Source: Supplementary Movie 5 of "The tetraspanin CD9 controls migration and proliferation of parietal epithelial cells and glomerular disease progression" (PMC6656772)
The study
The authors ask what CD9, a membrane protein, does in parietal epithelial cells (PECs), which line the capsule around the kidney glomerulus, using mouse disease models, human biopsies and a cultured PEC line.

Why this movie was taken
It is one of six gap assays comparing PECs carrying Cd9 shRNA or a scramble (control) shRNA, each in basal medium, with HB-EGF or with PDGF-BB. This one shows scramble shRNA PECs with the growth factor HB-EGF (10 ng/mL in the methods). Cells were grown to confluence in a two-well ibidi insert and kept overnight in 1% serum; removing the insert left a cell-free gap of 500 µm between two cell layers. Single panel, greyscale transmitted light, no fluorescent marker. The movie covers 24 h in 49 frames, consistent with the stated one image every 30 min (the methods give 12 h of imaging, the movie description 24 h). No clock or scale bar is printed.

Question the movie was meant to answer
How do control PECs at the gap edges behave over time in the presence of HB-EGF, and does the cell-free area change?

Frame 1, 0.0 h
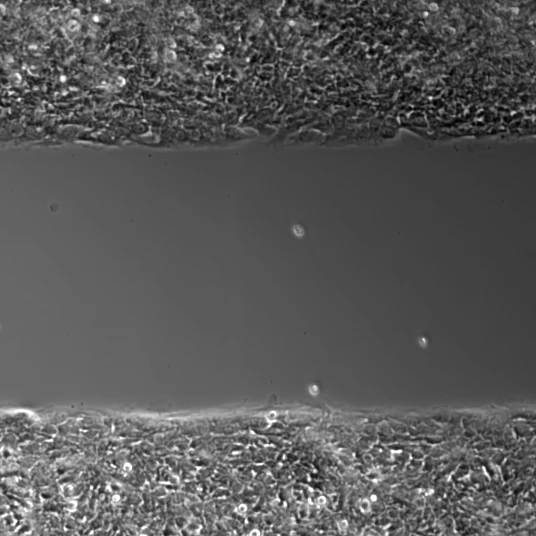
Parietal epithelial cells line Bowman's capsule as a normally quiet sheet, but in some glomerular diseases they become activated, migrate and proliferate. Here two confluent sheets of a PEC line face each other across bare substrate. The insert was lifted out rather than scratched, so the border cells have lost contact on one side with probably little injury. HB-EGF is known from other work to activate EGFR, which through ERK, PI3K and Rac can promote lamellipodia, adhesion turnover and division. CD9 can associate with integrins and with the membrane-bound HB-EGF precursor; these scramble cells should keep it, making them the reference for the Cd9 knockdown. The assay asks whether free space plus HB-EGF sets the margins advancing, though closure alone cannot separate migration from proliferation.

At this moment the PECs still hold the shape the insert imposed. Both margins are nearly straight, and cells there lie stretched along the border, with no broad protrusions reaching into the gap. Behind them the cells are tightly packed, their contrast coming from thickness and refractive edges. Scattered round, refractile cells on the sheets may be dividing, dying or loosely attached; the few isolated bodies in the gap are probably detached cells, not migrants.

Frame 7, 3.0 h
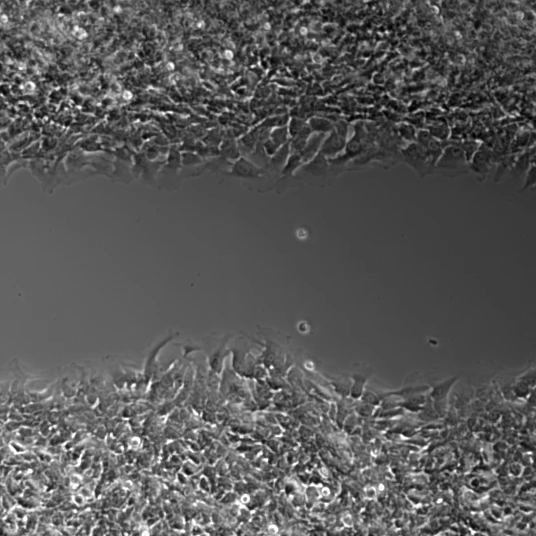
Within three hours both PEC sheets have switched from a static border to collective advance. The border cells, first lying along the edge, begin sending out thin, uneven protrusions by 0.5–1 h. By 3 h they carry broad, flat lamellae facing the gap, and the rows behind have spread, with many cells now pointing toward the free space. This probably reflects Rac- and Arp2/3-driven actin assembly at the free side, with followers pulled through cell–cell contacts, since the sheets stay continuous.

Taking the starting gap as 500 µm, most of the border has moved roughly 60–80 µm. One stretch of the lower sheet bulges about twice as far, mostly after 1.5 h, either behind leader-like cells or because crowding was released there. Three hours is too short for division to contribute much, so spreading and migration dominate. HB-EGF's share needs the basal-medium movie. The round bodies in the gap come, go or stay rounded without spreading, supporting detached cells.

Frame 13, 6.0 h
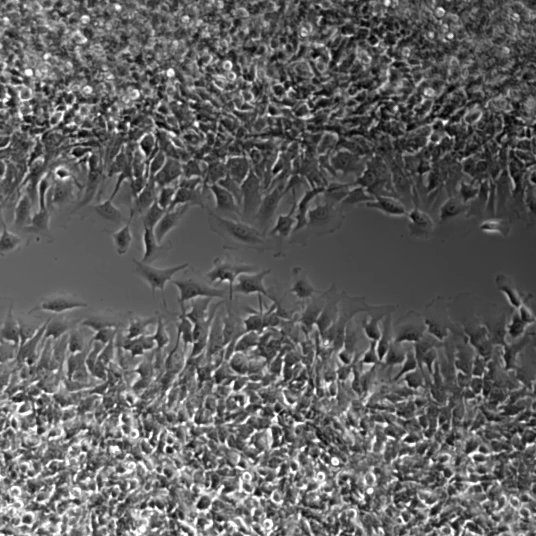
The advancing PECs are loosening from a continuous front into a mix of sheet and single-cell migration. By 4.5 h, cells on the lower bulge narrow into tapered, forward-pointing shapes. From about 5 h several break away, their bodies moving ahead while thin processes trail toward the sheet, probably tethers or retraction fibres left as the rear detaches. The upper border splits into elongated fingers, with a few nearly separate cells. This amends the earlier picture of followers pulled by intact contacts: at the tip, traction now seems to exceed cell–cell adhesion. In other epithelia, EGFR signalling can weaken junctions and promote scattering, so HB-EGF may contribute, but falling density at the front could do the same.

Counting the forward cells, the fronts advanced roughly another 110–130 µm each, about twice as fast as in the first three hours, and the lower flanks have largely caught up with the bulge. Foremost cells from opposite sides nearly meet, and only about a quarter of the starting cell-free area is left. Migration still dominates; any contribution from division is unresolved.

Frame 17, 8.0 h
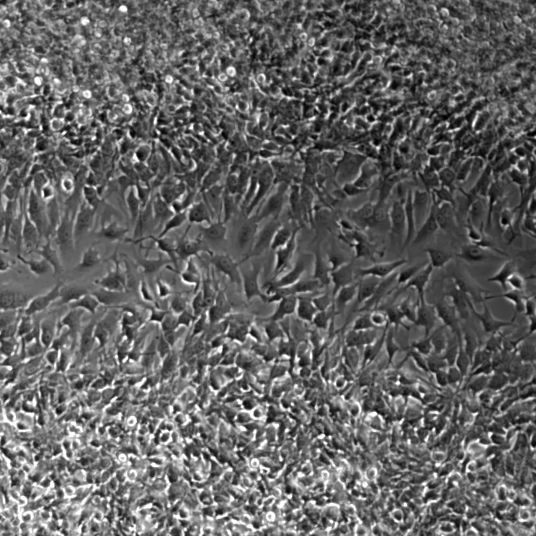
The two PEC populations have met and joined into a loose network, so the gap has stopped being one continuous space. Detached cells and fingers bridge the middle by 6.5–7 h; the wide opening beside them fills by about 7.5 h, leaving bare patches and a narrow strip at one flank at 8 h, only a few per cent of the starting gap. The free area had been shrinking by about a sixth of the starting gap per hour and loses pace only after 6.5–7 h, as space runs out. Cover comes so quickly probably because scattered cells cross ahead of the sheets and followers fill in behind them.

The meeting cells interdigitate, with no straight seam, and extend thin processes between neighbours. They stay spread and far sparser than the packed rear, so coverage here is not yet a restored epithelium. Whether junctions have re-formed cannot be told without a marker.

A spread cell beside the upper sheet rounds up at 7.5 h, and two adjoining bodies lie there at 8 h; nearby another rounded cell already looks two-lobed at 7.5 h. These suggest some divisions, although two other cells at one flank have simply stayed rounded since about 6.5 h. HB-EGF could favour division, but 30-min sampling leaves it unproven, and migration still explains most closure.

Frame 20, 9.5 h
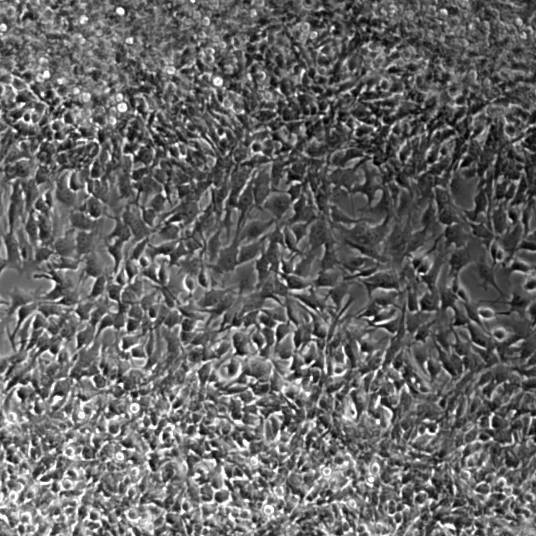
The PECs have moved from crossing the gap to filling it in. The bare strip left at one flank is cut down to an isolated pocket by 9 h and shrinks little afterwards. Followers from both sides crowd into the bridging network, so the former gap is now mostly covered, though still sparser than the rear sheets. With free space on no consistent side, its cells point in many directions, probably because local contacts now steer their protrusions. Small pockets persist or open anew between cells, at the opposite flank and beneath the upper sheet, suggesting continued movement within a loosely joined layer rather than a sealed epithelium.

Division now has better support: toward the opposite flank, a site with flat cells at 8.5 h holds a refractile, two-lobed body at 9 h and flat, elongated cells again at 9.5 h, as expected of cytokinesis followed by quick respreading. Near the middle, a cell that is round at 8.5 h faces a second body at 9.5 h, but a separate neighbour already lay beside it at 9 h, so this is not good evidence. HB-EGF may favour division, as may lower crowding, but so few events add little area, so migration still accounts for most of the closure.

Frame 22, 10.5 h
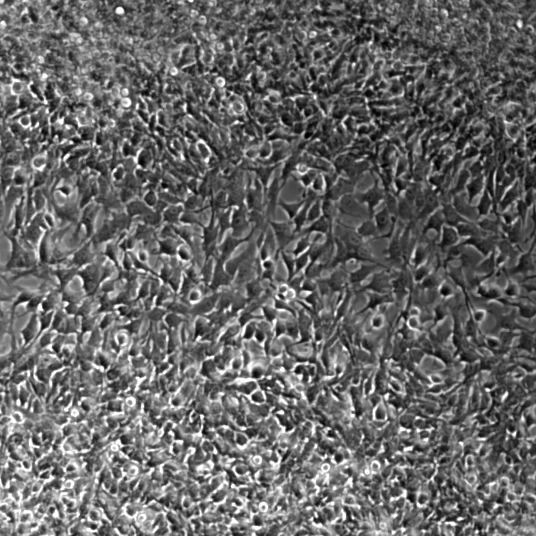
The PECs are now remodelling a mostly covered gap, and cells keep exchanging places without sealing it. The flank pocket that had stalled holds until 10 h, then narrows to a slit as cells extend across it. At the opposite flank, cell bodies and long thin processes occupy much of the former opening. Meanwhile new pockets open between cells nearer the upper sheet, so net gain in cover is small. Local pulling and retraction probably exceed cell–cell adhesion in places, though HB-EGF's part in that cannot be judged from this movie alone. Followers also make density more even across the former lower border.

Division gains further support: two cells in the sparse zone are round and refractile at 10 h, and each site holds closely paired bodies at 10.5 h. Fragmentation of a dying cell remains possible, especially for the brighter cluster. Rounding alone is weak evidence, since another cell appears to stay rounded throughout this hour without visibly splitting.

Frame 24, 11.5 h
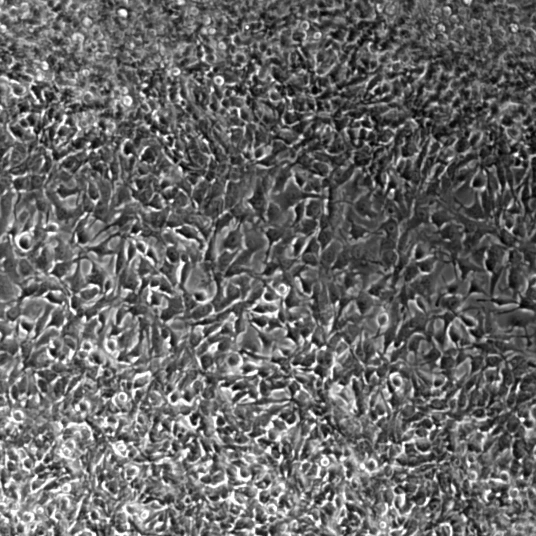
The PECs are still exchanging places inside the covered gap, with a modest net gain in cover. The slit left from the earlier flank pocket is now occupied by spread cells, and the pockets beneath the upper sheet, still open at 11 h, are largely filled by 11.5 h. At the opposite flank a small opening persists, crossed by long, straight processes that are probably stretched extensions or retraction fibres under tension. Elsewhere, pale flat patches appear among cells at the former lower border by 11 h and nearer the middle by 11.5 h; these could be bare substrate or very thin lamellae. Such turnover suggests protrusion and retraction are now nearly balanced, with contacts too weak or transient to hold a stable sheet.

The two sites of paired bodies at 10.5 h part ways. At the brighter cluster a single round, refractile body remains, which fits a dying or loosely attached cell, or one daughter slower to respread. At the other, the pair grows dimmer and broader by 11 h and only flat cells lie there at 11.5 h, as respreading daughters would. That makes at least one division probable, though its share in closure remains small and unproven.

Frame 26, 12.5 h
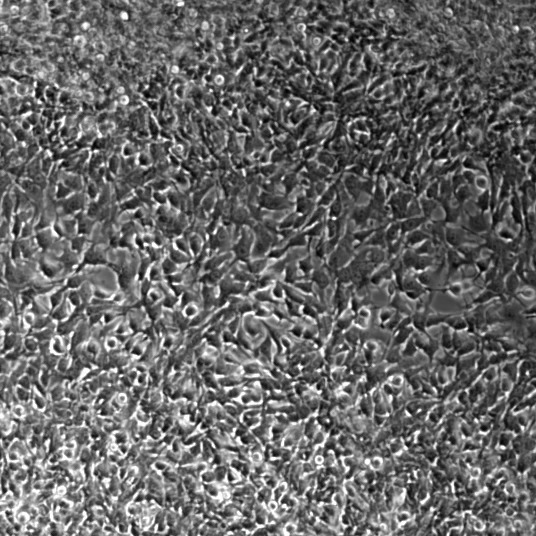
The PECs keep trading covered and open space within the former gap, so cover shows no clear net gain over this hour. Cells at the lower former border curl into one pale patch and fill it by 12.5 h, and the flank opening crossed by straight processes is largely occupied. Yet smooth, rounded pockets appear farther in from that flank and in the sparse zone on the other side, where a pale area at 12 h becomes sharply outlined at 12.5 h. Their concave cell borders suggest contractile pull on bare substrate, though very thin lamellae remain possible.

Elongated cells near the middle now align in oblique streams running from the lower sheet toward the upper. This is probably contact guidance between crowded, spindle-shaped neighbours, as in other dense cultures, replacing the more mixed orientations of 9.5 h there.

Beside a patch that shrinks, a conspicuously round cell stands out at 12 and 12.5 h. A compact cell has occupied that site since about 8.5 h, much longer than mitotic rounding usually lasts, so it is probably a poorly spread cell rather than one entering mitosis; no division is visible.

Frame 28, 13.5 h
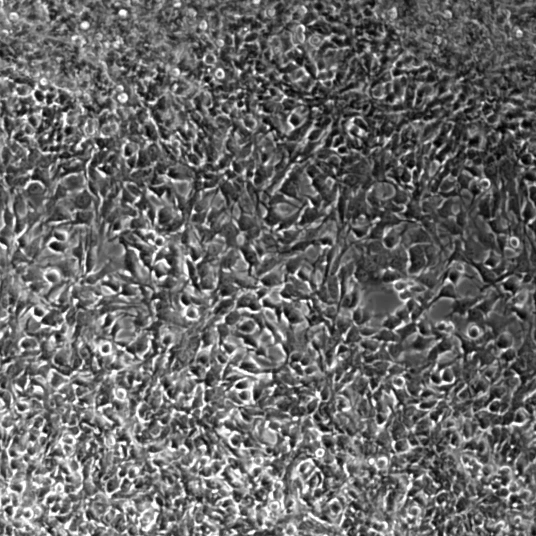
The PECs keep turning over cover without sealing the former gap, and these holes can now be followed closing and opening within single 30-min intervals. The pockets near one flank are largely occupied by 13 h. By 13.5 h a wide, smooth opening is back near where the smaller one lay, with another beside it. On the other side, the rounded pocket of 12.5 h gives way to a paler, angular patch bordered by straight processes. Such quick reversals fit active spreading and retraction by neighbours with weak adhesion better than slow filling by division.

At the lower former border, cells lie in curved arcs around one another. Local crowding and alignment probably produce this small whorl, while the oblique streams nearer the middle look more broken up.

Several round cells remain round throughout the hour, and small refractile bodies appear beside the reopened pocket. These could be dividing, blebbing or detaching cells, so proliferation stays unproven.

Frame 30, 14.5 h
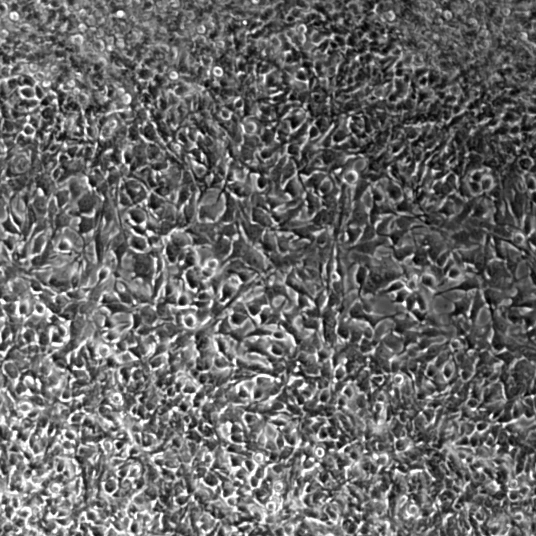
The PECs are closing the openings near one flank while continuing to exchange cover elsewhere, so the former gap looks slightly fuller than at 13.5 h. Most of the change falls in the first half hour: by 14 h spread cells and processes invade the wide opening, and by 14.5 h only two small pale patches remain there. On the other flank, the angular patch is also largely occupied. Beneath the upper sheet, however, a pale area becomes a rounded, sharply outlined pocket, probably from local retraction, although a thin lamella could look alike.

The small whorl flattens into a stack of roughly parallel, elongated cells. Beside it, the streams I called broken up now include a narrow oblique cord and a straight strand running between the two sheets. This probably reflects alignment under tension, with crowding turning neighbours together.

A newly round cell and a tight cluster appear near the upper sheet, but neither shows a traceable division.

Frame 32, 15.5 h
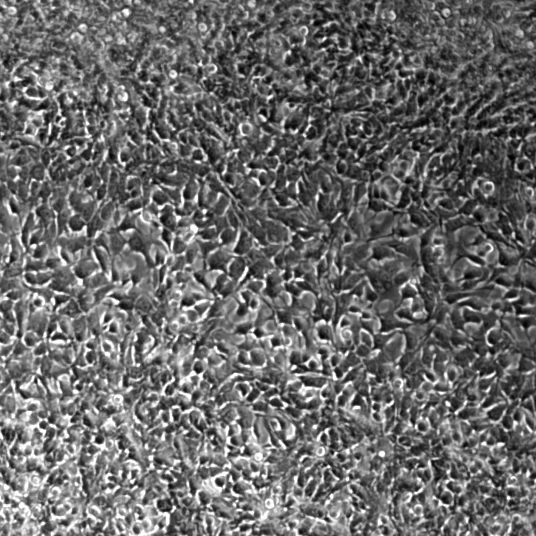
The PECs are still rearranging inside the covered gap, with no clear net gain in cover. The rounded pocket beneath the upper sheet is occupied by 15 h, as are most of the small patches left near one flank. By 15.5 h broad, pale areas lie between cells toward that flank again, and another near the opposite side persists from 15 h. Some have faint internal texture, so very thin spread cells are as likely as bare substrate.

Cell alignment is also short-lived. The parallel stack at the lower former border gives way to shorter, rounder cells by 15 h and the straight strand between the sheets breaks up, while a new oblique strand extends from the upper sheet by 15.5 h. Local traction therefore probably aligns neighbours only briefly.

The cluster near the upper sheet now holds one round body without visible daughters, weakening a division there. Near the middle, a long-rounded cell is replaced by several small round bodies, which suits blebbing or fragmentation at least as well as division.

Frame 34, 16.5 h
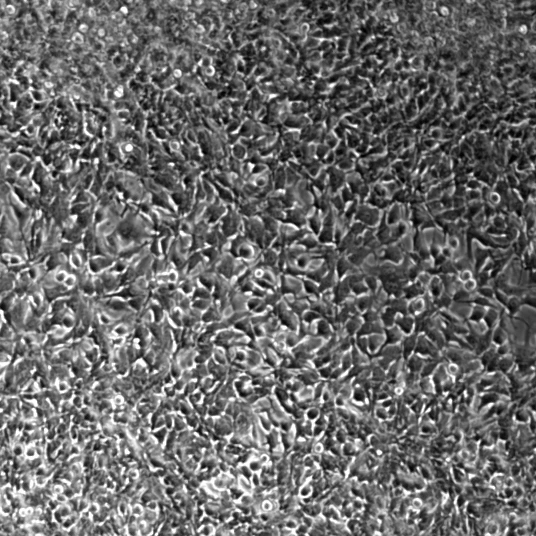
The PECs are still trading cover in the former gap without sealing it, but this hour gives the best-traced division so far. Toward one flank, near the middle, a place held by spread cells at 15.5 h has a large, round, refractile cell at 16 h and two touching round bodies of similar size at 16.5 h. That sequence fits mitotic rounding and cytokinesis better than fragmentation, although respreading daughters are not yet seen. Other pairs, one nearer the middle and one toward the opposite flank, lack clear parents. Proliferation is therefore likely under way, but one probable division adds little area and does not show an HB-EGF effect.

Toward that opposite flank, a pocket persists from 16 h, and a smooth opening at its margin is sharply outlined by 16.5 h, crossed by a thin process, suggesting continued retraction by neighbours. The other flank's pale area now resembles a broad, textured lamella, favouring thin spread cells there. The oblique strand from the upper sheet has dispersed.

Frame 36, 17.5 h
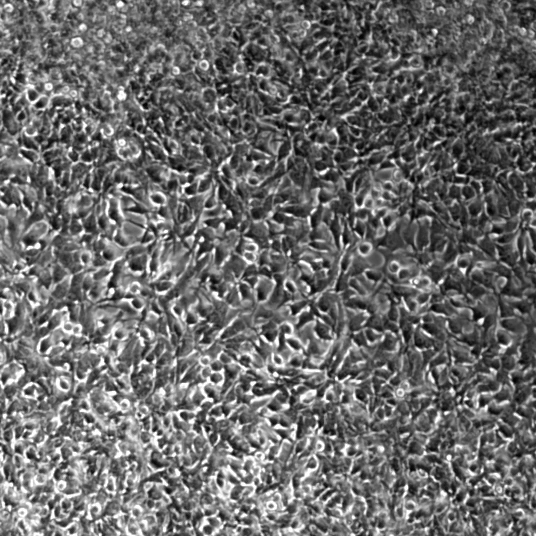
The PECs give a second well-traced probable division this hour while cover in the former gap keeps turning over. Near the middle, a large round cell at 16.5 h is replaced at 17 h by two touching, refractile bodies, and by 17.5 h a broader, less compact pair lies there. That order fits mitosis with daughters beginning to flatten better than blebbing. The earlier pair toward one flank cannot be followed to spread daughters, and a new group of round cells near the lower former border has no clear parents. Proliferation is thus better supported, but still adds little area.

The sharply outlined opening at the opposite flank is largely occupied by 17 h, though pale, smooth areas persist farther in. On the other side, the broad textured lamella gives way at 17 h to angular patches crossed by straight processes, probably retraction under tension; most are covered by 17.5 h. Near the middle, cells form a curved strand between the sheets, suggesting that brief alignment has returned.

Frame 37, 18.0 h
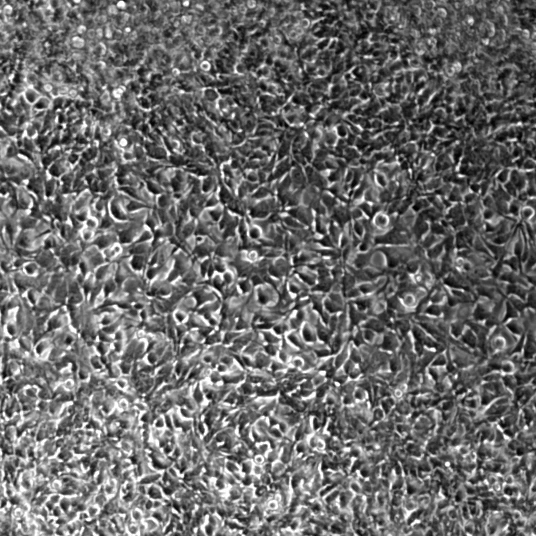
The PECs keep rearranging within the covered gap, and openings toward one flank fill in this half hour with no clear sign of a sealed sheet. There, the angular patch and the pale streaked area beside it are largely occupied by spread cells, and several neighbours now curl into a rounded group edged by a curved cell. This probably reflects the same short-lived local traction and alignment, since the curved strand between the sheets has meanwhile mostly dispersed. Toward the opposite flank, a smooth pale oval persists.

Evidence on division is mixed. The group of round cells near the lower former border gives way to flatter, spread cells, so rounding there was reversible or followed by respreading, but parentage is unknown. Near the middle, one member of the touching pair is still a refractile ring while the other fades into a flatter body beside it. That suits two daughters respreading at different times, although a shrinking or detaching cell cannot be excluded, so the division there stays probable. A large, newly prominent round cell toward the opposite flank could be entering mitosis.

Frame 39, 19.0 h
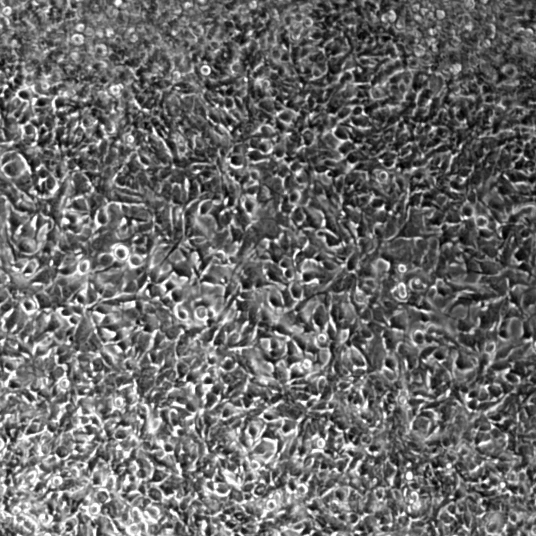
The PECs keep reorganising the covered gap without a clear net gain in cover, and tension between neighbours still seems to form and release quickly. The curled group near one flank first widens into a looped set of cells, then by 19 h opens into a pale, flat area holding two rounded bodies, while narrow oblique strands reappear nearer the middle. At that flank, beside the upper sheet, cells form a sharply rimmed, rounded patch with a darker body inside, so it is probably a compact cell or cell group rather than bare substrate. Across the gap, the pale oval narrows to a small remnant as neighbours close on it, while broad, smooth areas crossed by straight processes spread around it; these could be thin lamellae or bare substrate.

Division remains unresolved. The large round cell I suggested might be entering mitosis is replaced by one smaller body at 18.5 h, with no visible pair, so that example is weakened. Lower on the same flank, another round cell elongates and looks two-lobed by 19 h, fitting cytokinesis or blebbing. Near the curled group, a large, refractile cell appears by 18.5 h and stays round, possibly in mitosis.

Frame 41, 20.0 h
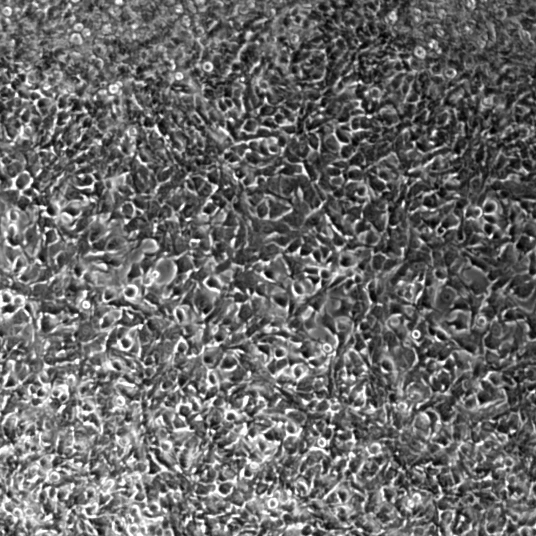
The PECs keep the former gap covered without sealing it, and openings still form as fast as others fill. The rimmed patch beside the upper sheet has internal texture at 19.5 h and gives way to compact cells by 20 h, so it was probably cells changing shape rather than a hole. Across the gap, the last of the long-lived pale oval is covered by 19.5 h, while a new smooth oval opens nearer that flank at 20 h. In the pale area near the first flank, a smooth oval containing a round body is evident by 19.5 h; at 20 h a compact oval lies there with small refractile bodies at its edge and a second smooth patch beside it. Neighbours may be retracting around bare substrate, although a thin or swollen cell could look similar. The oblique strands have largely dispersed, while near the upper sheet cells spread into broad, angular shapes with radiating processes, suggesting tension now pulls in several directions.

Division gains no support. The large refractile cell stays round at 19.5 h, then leaves no clear pair. The two-lobed cell toward the opposite flank also persists, then gives way to a textured patch without separated daughters, weakening my cytokinesis reading.

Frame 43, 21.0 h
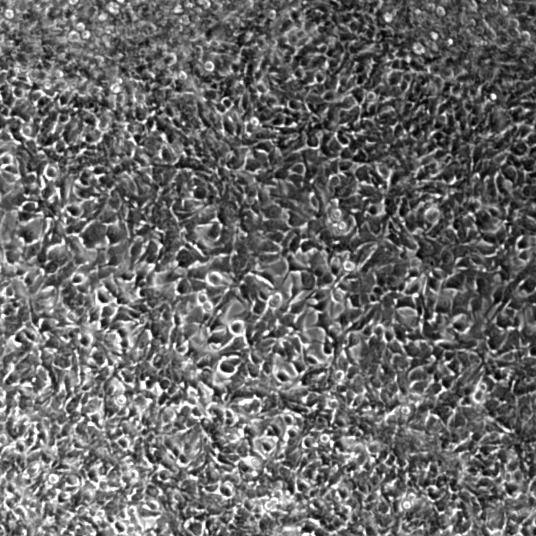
The PECs produce one of the better-traced probable divisions of the movie, while cover in the former gap still turns over without net gain. Between one flank and the middle, a site held by spread cells at 20 h contains a round, refractile cell at 20.5 h and two touching bodies at 21 h. That order fits mitotic rounding and cytokinesis, though respread daughters are needed to exclude blebbing. A second round cell nearer the middle becomes elongated without a visible pair, and a cluster beneath the upper sheet has no clear parent.

The smooth ovals near the flank are replaced within half an hour by spread, textured cells, and the oval that opened on the opposite side at 20 h broadens at 20.5 h and is covered by 21 h. New smooth areas meanwhile open around the rounding cells near the middle and persist to 21 h. Rounding cells withdrawing their margins may contribute, along with neighbours' contraction, but thin lamellae remain possible. A straight oblique strand beside them suggests renewed local tension.

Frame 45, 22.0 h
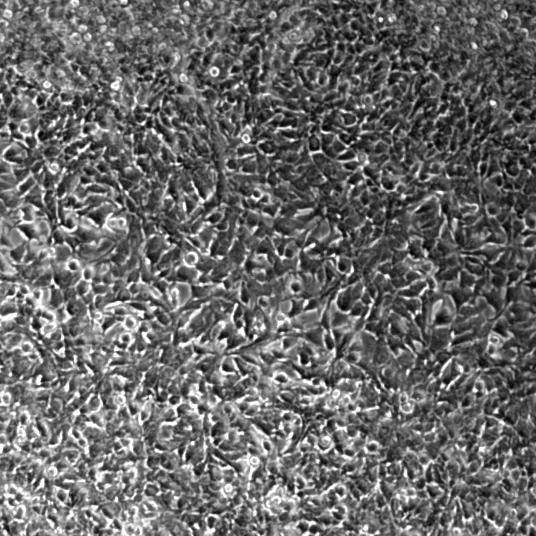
The PECs give another probable division with a clear order, this time in the sparse zone toward one flank: spread cells at 21 h, a large, refractile round cell at 21.5 h, and two touching bodies at 22 h. Nearer the middle, the round cell present at 21 h is replaced by two separate round bodies, then by flatter cells, which would fit cytokinesis and respreading, although movement of the pair already nearby could mimic it. That earlier pair cannot be followed as two spread daughters, so it remains only probable. Proliferation thus gains support, but HB-EGF's contribution cannot be judged without the basal control.

Cover still turns over without clear net gain. Most smooth areas near the middle are occupied by 21.5 h, while others appear toward both flanks by 22 h, including a sharply outlined oval. Cells curve around two round bodies near one flank, and a new oblique strand forms nearer the middle, probably through renewed local traction and alignment.

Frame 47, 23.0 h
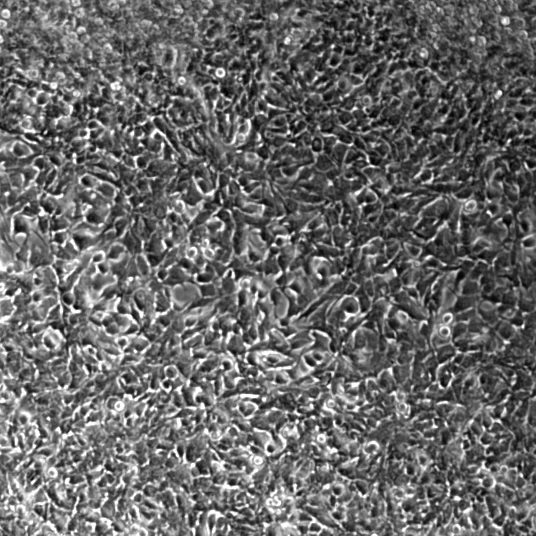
The PECs give two more well-ordered probable divisions, so proliferation late in the movie is better supported, while cover still shows no clear net gain. Between one flank and the middle, a large round cell at 22 h becomes two touching bodies at 22.5 h and separated bodies at 23 h; an extra small refractile body beside them leaves some room for blebbing. Toward the opposite flank, the sharply outlined oval I read at 22 h as an opening contains a cell that is round by 22.5 h and is replaced by a touching pair at 23 h, so it probably marked margin withdrawal before mitosis. The touching pair of 22 h gives way to flatter cells, compatible with respreading, though the daughters cannot be identified.

Smooth ovals near the middle persist from 22.5 h, perhaps bare or thinly covered. The oblique strand disperses, while cells in the upper sheet converge into a fan, suggesting local traction has shifted there.

